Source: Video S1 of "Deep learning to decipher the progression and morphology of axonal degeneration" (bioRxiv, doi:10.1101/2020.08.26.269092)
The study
The authors grow primary cortical neurons from E14 mouse embryos (CD1) in a microfluidic device whose microgrooves separate axons from cell bodies. They expose the axons to hemin, a product of red blood cell breakdown, as an in vitro model of hemorrhagic stroke, and film them. A trained neural network (EntireAxon CNN) then labels axon features in each image.

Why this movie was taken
It is the 0 µM hemin (vehicle) condition, the control for movies at 50, 100 and 200 µM. Left: phase-contrast time-lapse of living axons, with no fluorescent marker. Right: the network's segmentation of the same field, with background black, axon dark grey, axonal swelling intermediate grey and axonal fragment light grey; these are computed labels, not stains. One frame every 30 min; the printed clock runs from 1.5 to 24.0 hours, and recording was set up about 1 h after treatment. Playback 7 frames/s. Scale bar 50 µm.

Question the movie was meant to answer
How do the shape and extent of axons, and the areas labelled axon, swelling and fragment, behave over a day without hemin?

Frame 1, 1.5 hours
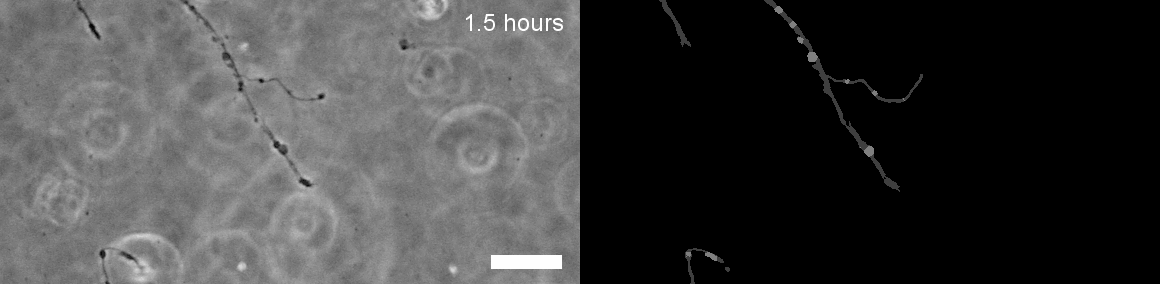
These are the far ends of cortical axons, separated by microgrooves from the cell bodies that supply them. Microtubules carry membrane, mitochondria and proteins out along each shaft, while actin in the growth cone pushes and steers the tip. In other work, hemin promotes oxidative damage, and failing axons bead, swell and fragment as transport and the cytoskeleton break down. Here the axons received only vehicle, so the movie tests how much growth, retraction and swelling occur without that insult.

At 1.5 hours the axons look intact and sparsely cover the substrate. The main axon runs unbroken for roughly 150 µm to a dense, thickened tip, probably a compact growth cone, and gives off a thin, wavy collateral with its own dark ending. Two other axons reach only short distances into the field.

The main shaft already carries several phase-dense beads, some of which the network labels as swellings. They may be ordinary varicosities holding mitochondria or cargo, or mild stress from culture; one frame cannot separate these. Most of the segmented area is axon, and none is labelled fragment. The network draws the collateral almost 20 µm beyond its dark tip, where phase contrast shows hardly any process, so the living tip, not the label, marks the growth front here. Whether any tip is advancing is not yet known.

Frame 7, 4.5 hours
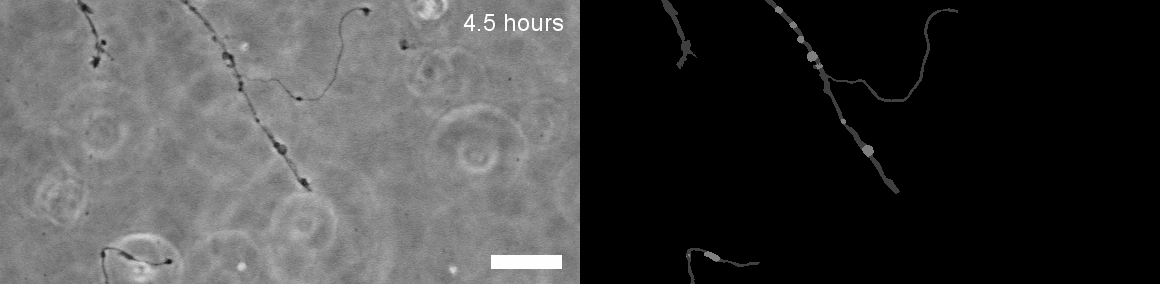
Without hemin, the axons are growing, but each tip keeps its own pace. The collateral's growth cone adds roughly 75 µm in 3 hours, laying down a thin, unbroken shaft and finally turning sharply. Actin-driven steering, with microtubules and membrane filling in behind, probably underlies this. Behind it, a dense bead drifts about 13 µm back toward the main axon between 2.5 and 4.5 hours, too slowly for steady fast transport; it may be a halting cargo cluster or a local bulge of the shaft.

The short axon near the upper edge advances about 20 µm in phases: its tip forks, rounds up, then moves on, leaving a narrower shaft with a round bead and a fine side process. This fits growth-cone pausing and possible early branching. The lower axon elongates mainly in the last hour, while the main tip makes little net progress.

The main axon's largest beads persist without breaking its shaft, favouring stable varicosities over progressive degeneration. The network's outline of the collateral and upper axon at 1.5 hours matches the living tips at 2.0 hours, so the panels were briefly out of step, by about one frame, until 2.5 hours.

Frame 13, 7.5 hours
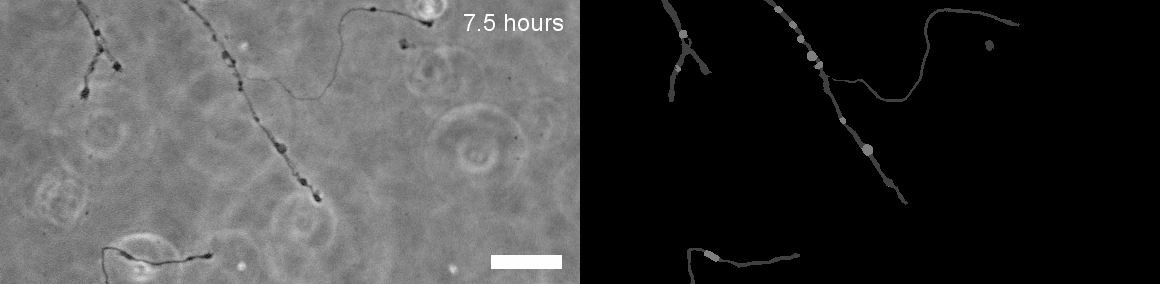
Vehicle-treated axons are still extending, and the upper axon has now built two branches. Its fine side process lengthens and thickens first, mostly by 6.5 hours, acquiring a dark tip; its sister tip stalls until about 6 hours, then gains roughly 20 µm. This supports the earlier guess of branching. Microtubules have probably entered the side process and stabilised it; the alternating growth could reflect competition for supplies or independent pauses.

The collateral adds about 45 µm but slows in the last hour, near a round, bright object, though contact is unproven. A dense bead partway along its shaft disappears without breaking it, suggesting a transient accumulation. The lower axon advances fastest in the first half hour, while the main tip gains only 10–15 µm, mostly after 6 hours.

The main shaft's swellings stay put, and new swelling labels on the upper axon accompany growth, not degeneration. The isolated new "axon" patch marks a stationary, already visible body, probably debris.

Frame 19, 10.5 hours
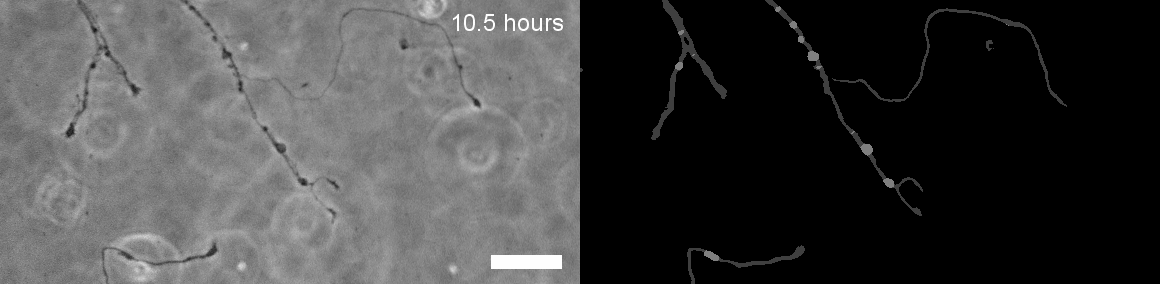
The vehicle-treated axons keep adding shaft, and the main axon now forks. A side process buds around 8 hours from the dense bead just behind its tip, then lengthens into a hooked branch with a dark ending, while the original tip gains only about 15 µm. That bead lies near where the growth cone had earlier paused. In other cortical cultures, paused growth cones leave behind sites that later sprout, so this swelling probably marks a remodelling site rather than damage.

The collateral's slowdown was temporary: it turns, grows about 40 µm between 8 and 9 hours, then slows again. Both branches of the upper axon extend together, by roughly 30 and 20 µm, which weakens the idea that they compete for limited supplies. The lower axon's tip curves slightly, then stalls.

The shafts stay continuous and no fragments appear. Small swelling labels come and go, mostly because the network reclassifies borderline beads.

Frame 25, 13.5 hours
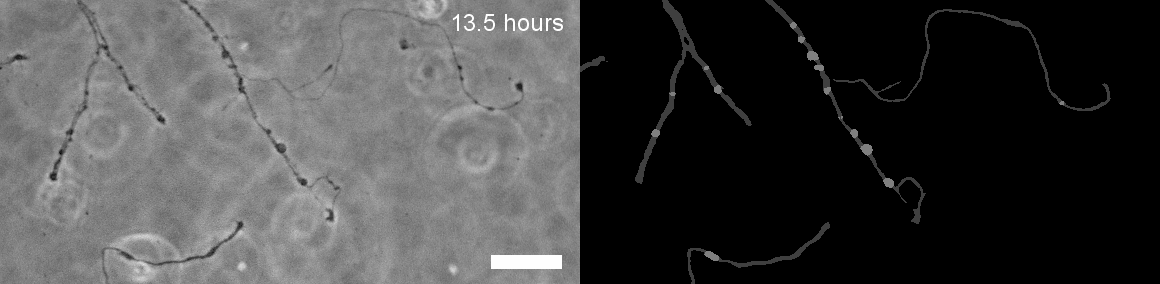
Vehicle-treated axons are still building territory at 13.5 hours, now partly by sprouting behind their tips. A thin side process has become visible beside the collateral near its base; its dark tip, present since about 9 hours, barely moves until 12 to 12.5 hours, then advances roughly 20 µm, trailing a fine strand. Another faint process leaves the opposite side of the main shaft from about 12 hours. Meanwhile the collateral's main tip adds about 45 µm at a fairly steady pace, curling back on itself. Uneven traction or actin assembly across the growth cone could cause this turn.

The upper axon's branches lengthen by about 30 and 25 µm, again together, although the first stops in the last half hour. It leaves a persistent bead just behind its 10.5-hour tip, consistent with swellings being remnants of growth-cone remodelling. The lower axon resumes after 11 hours, gaining about 25 µm, and another axon enters the field.

The main axon's hooked branch curves back to its original tip by 11.5 hours; contact or fusion is unproven, and neither then gains much. More beads are labelled, but most were already visible, and no fragments appear.

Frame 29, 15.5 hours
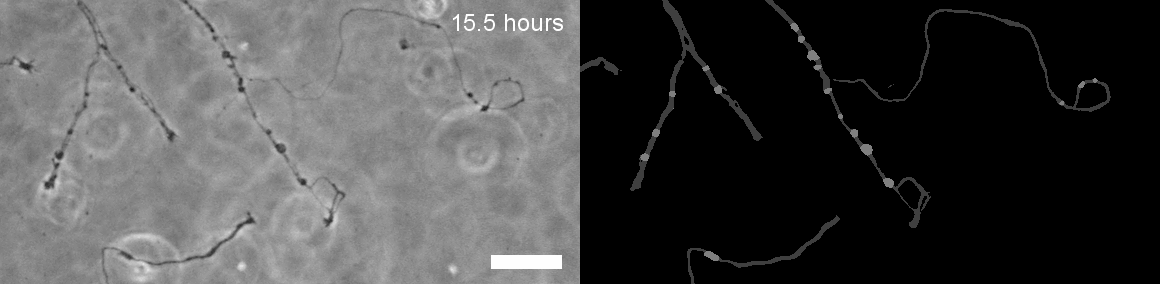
The vehicle-treated axons keep extending, though more slowly, and some now meet axon shafts instead of open substrate. The collateral's growth cone continues curling, pauses between about 14.5 and 15 hours, then advances to its own shaft, leaving a nearly closed loop. The persistent turn favours a lasting steering bias; adhesion at the meeting point is plausible but unproven. The network labels swellings where this cone paused, again linking some swellings to remodelling.

The collateral's side process loses its separate dark tip by 14 hours, while dark bodies appear farther along the collateral's rising shaft. Its growth cone may have joined and followed that shaft (fasciculation); retraction with unrelated cargo movement could look similar. The side process's axon label fades later, without a fragment label.

The upper axon's first branch has nearly stalled, gaining about 7 µm, while its second adds about 14 µm. The lower axon gains about 9 µm, roughly half of it in the last half hour. The main axon's hooked branch remodels rather than advancing: a dark body leaves its bend at 14 hours, a hairpin of two parallel strands stands out by 14.5 hours, and by 15.5 hours it has shortened and its dense material reaches into the hooked branch. The main shaft's beads stay put.

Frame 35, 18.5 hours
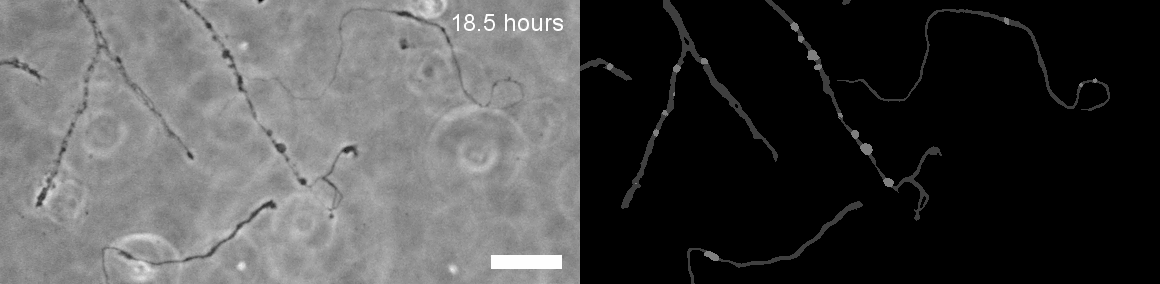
Without hemin, the axons are still redistributing growth among their tips. The main axon's hooked branch sprouts at its bend around 16 hours, as its dark, thickened stretch reaches that point. The sprout grows to roughly 30 µm and gains a dense, probable growth cone. Meanwhile the original tip's ending shrinks to a small dot by 17.5 hours. Its direct connection loses its label by 18.5 hours, yet a faint strand remains, so this is thinning, not proven pruning.

The collateral's loop grows fainter while a dark body leaves it and travels about 95 µm back along the collateral's own shaft, fastest between 16 and 17 hours. The shaft thickens along this route, so the growth cone is probably fasciculating with its own axon; retrograde cargo is less likely but possible. A smaller body apparently does the same on the upper axon's second branch, running about 45 µm back toward the fork between 16 and 17 hours along a shaft that looks doubled.

The upper axon's first branch changes between 18 and 18.5 hours: its fairly smooth shaft becomes a row of small beads while its tip has kept growing. This may be uneven thinning or mild stress. Both branches and the lower axon gain roughly 15–20 µm. The main shaft's large beads stay put.

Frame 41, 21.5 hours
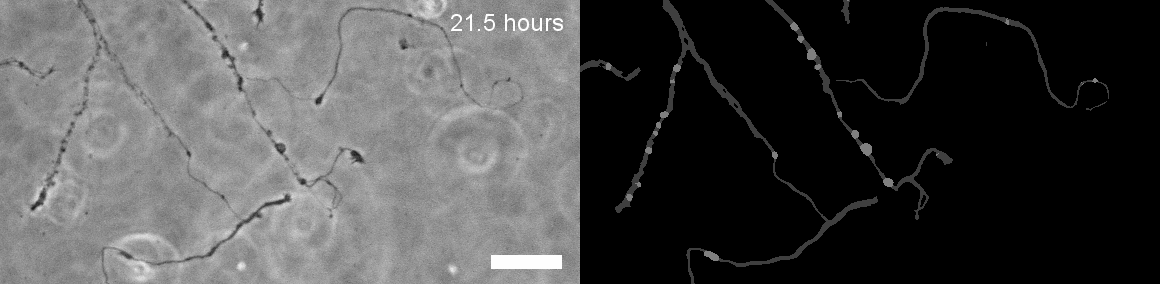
Without hemin, the axons are still extending late in the day, increasingly along or onto other shafts. The collateral's dark body runs another 105 µm or so back along its own shaft, fastest between 20.5 and 21 hours. The shaft darkens and widens behind it but stays thin ahead. That wake, and an average pace of about 35 µm per hour, similar to growth cones here and far below fast axonal transport, strengthen the idea of a growth cone fasciculating with its own axon. The network labels both strands as one, so it misses much of this growth.

The upper axon's second branch lingers until about 19 hours, then lays down roughly 55–60 µm of thin shaft, reaching the lower axon by 21.5 hours; whether it adheres or crosses is unclear. A bead stays at its former tip and is labelled a swelling, again marking growth-cone remodelling, not clear damage. The first branch stays beaded, and its labelled swellings rise from five to nine while its tip still creeps forward, so beading here does not stop growth; mild stress cannot be excluded.

The lower axon adds about 10 µm, the main axon's hooked branch tip reshapes with little advance, and the axon that reached the upper edge by about 18 hours grows into the field. The main shaft's beads stay put, and no fragments are labelled.

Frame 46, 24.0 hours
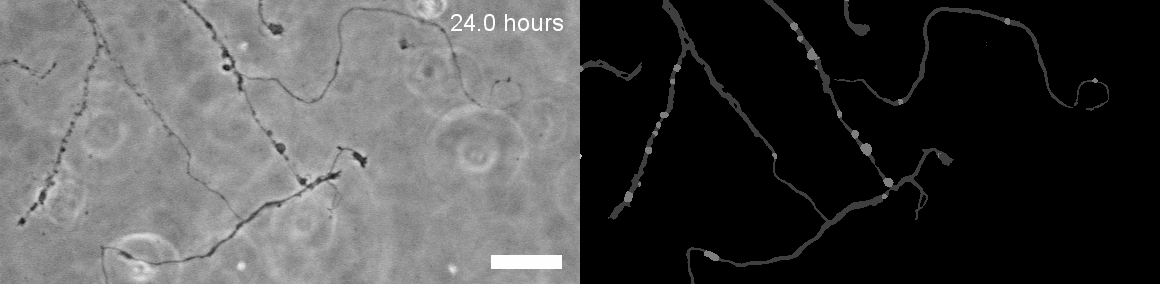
At 24 hours the vehicle-treated axons are still elongating, and growth cones are now reaching neighbouring shafts. The collateral's returning dark body creeps until about 23 hours, then runs roughly 60 µm in the last hour, ending as a rounded body beside the main shaft, just past the collateral's origin. The strand behind it is again thicker, consistent with a self-fasciculating growth cone that has met its parent axon; whether it adheres or crosses is unclear. The network misses this arrival.

The lower axon advances little until about 22.5 hours, then gains about 35–40 µm, passing the main axon's terminal bead and following the base of its hooked branch. The shaft may serve as an adhesive track. The upper axon's first branch and the newcomer at the upper edge each add roughly 15 µm.

The bead at the second branch's former tip has faded in phase contrast without breaking the shaft, though its swelling label persists, supporting transient remodelling. The first branch, in contrast, keeps its row of small beads while its tip advances. In other neurons, varicosities can form within seconds and partly reverse [PMC7886671], so beading alone need not mean degeneration, though mild stress is not excluded. The main shaft's beads persist, and no fragments have been labelled.

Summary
Cortical axons elongate as actin-driven growth cones advance and microtubules and membrane, supplied from distant cell bodies, consolidate the shaft behind them. The label-free images show the outcome, not these molecules. Under vehicle, each tip advanced in bursts and pauses. The collateral grew about 75 µm between 1.5 and 4.5 hours, while the main tip barely moved. The upper axon's side process had become a branch by 7.5 hours. A hooked branch budded beside a bead behind the main tip around 8 hours, then sprouted again around 16 hours as the original ending shrank. The collateral curled back to its own shaft by 15.5 hours. A dark body then travelled back along it, leaving a thicker strand, and stopped beside the main shaft by 24 hours. By 21.5 hours the upper axon's second branch had reached the lower axon, which by 24 hours had passed the main axon's terminal bead. From about 18.5 hours the upper axon's first branch turned into a row of small beads, yet its tip kept advancing. The largest beads on the main shaft persisted without breaking it.

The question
Without hemin, axons extended and branched, from three sparse processes at 1.5 hours to a larger, partly meeting network at 24 hours. Axon label rose about 3.6-fold. Swelling label rose about 2.4-fold, from roughly 9 to 21 swellings, so its share of labelled area fell from about 18% to 13%. Fragment label was absent throughout. In the paper's 50 and 200 µM hemin movies, axon label instead fell by about a third and two fifths, swelling's share rose to about 32% and 26%, and fragments accumulated. So this field shows growth with some beading, not fragmentation. Those fields were much denser, and there is one field per dose, so the comparison is only illustrative. The network also merges overlapping strands and was about one frame out of step at the start. Two cautions remain: the first branch's late beading could be mild stress, and the collateral's terminal loop fades to about half its contrast by 19 hours, though a faint strand persists even where its label is broken.

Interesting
1. The collateral's growth cone apparently followed its own shaft home, and a body on the upper axon's second branch may have done the same. Axons may not distinguish self from other when fasciculating here. Moderately confident for the collateral: the thicker wake and growth-cone-like pace favour growth over cargo, but retraction is not excluded. Membrane-labelling single axons and imaging microtubule plus ends (EB3) would separate these; blocking L1 or NCAM would test adhesion.

2. Swellings were of several kinds: some marked where growth cones paused, one lay beside a new branch, one drifted along the collateral and faded, and many appeared together along a still-growing branch. A swelling label therefore need not mean injury. Fairly confident of the association, not of cause. Actin, microtubule and mitochondrial reporters, plus calcium imaging, could distinguish sprouting beads from failing ones.

3. The main axon's original ending shrank while its newer branch grew, without fragment label. This could be local retraction with redistribution of material, but the direct connection thinned rather than clearly vanishing, so true pruning has low confidence. Photoconvertible tubulin could test reuse, and a membrane dye could follow the remaining strand.

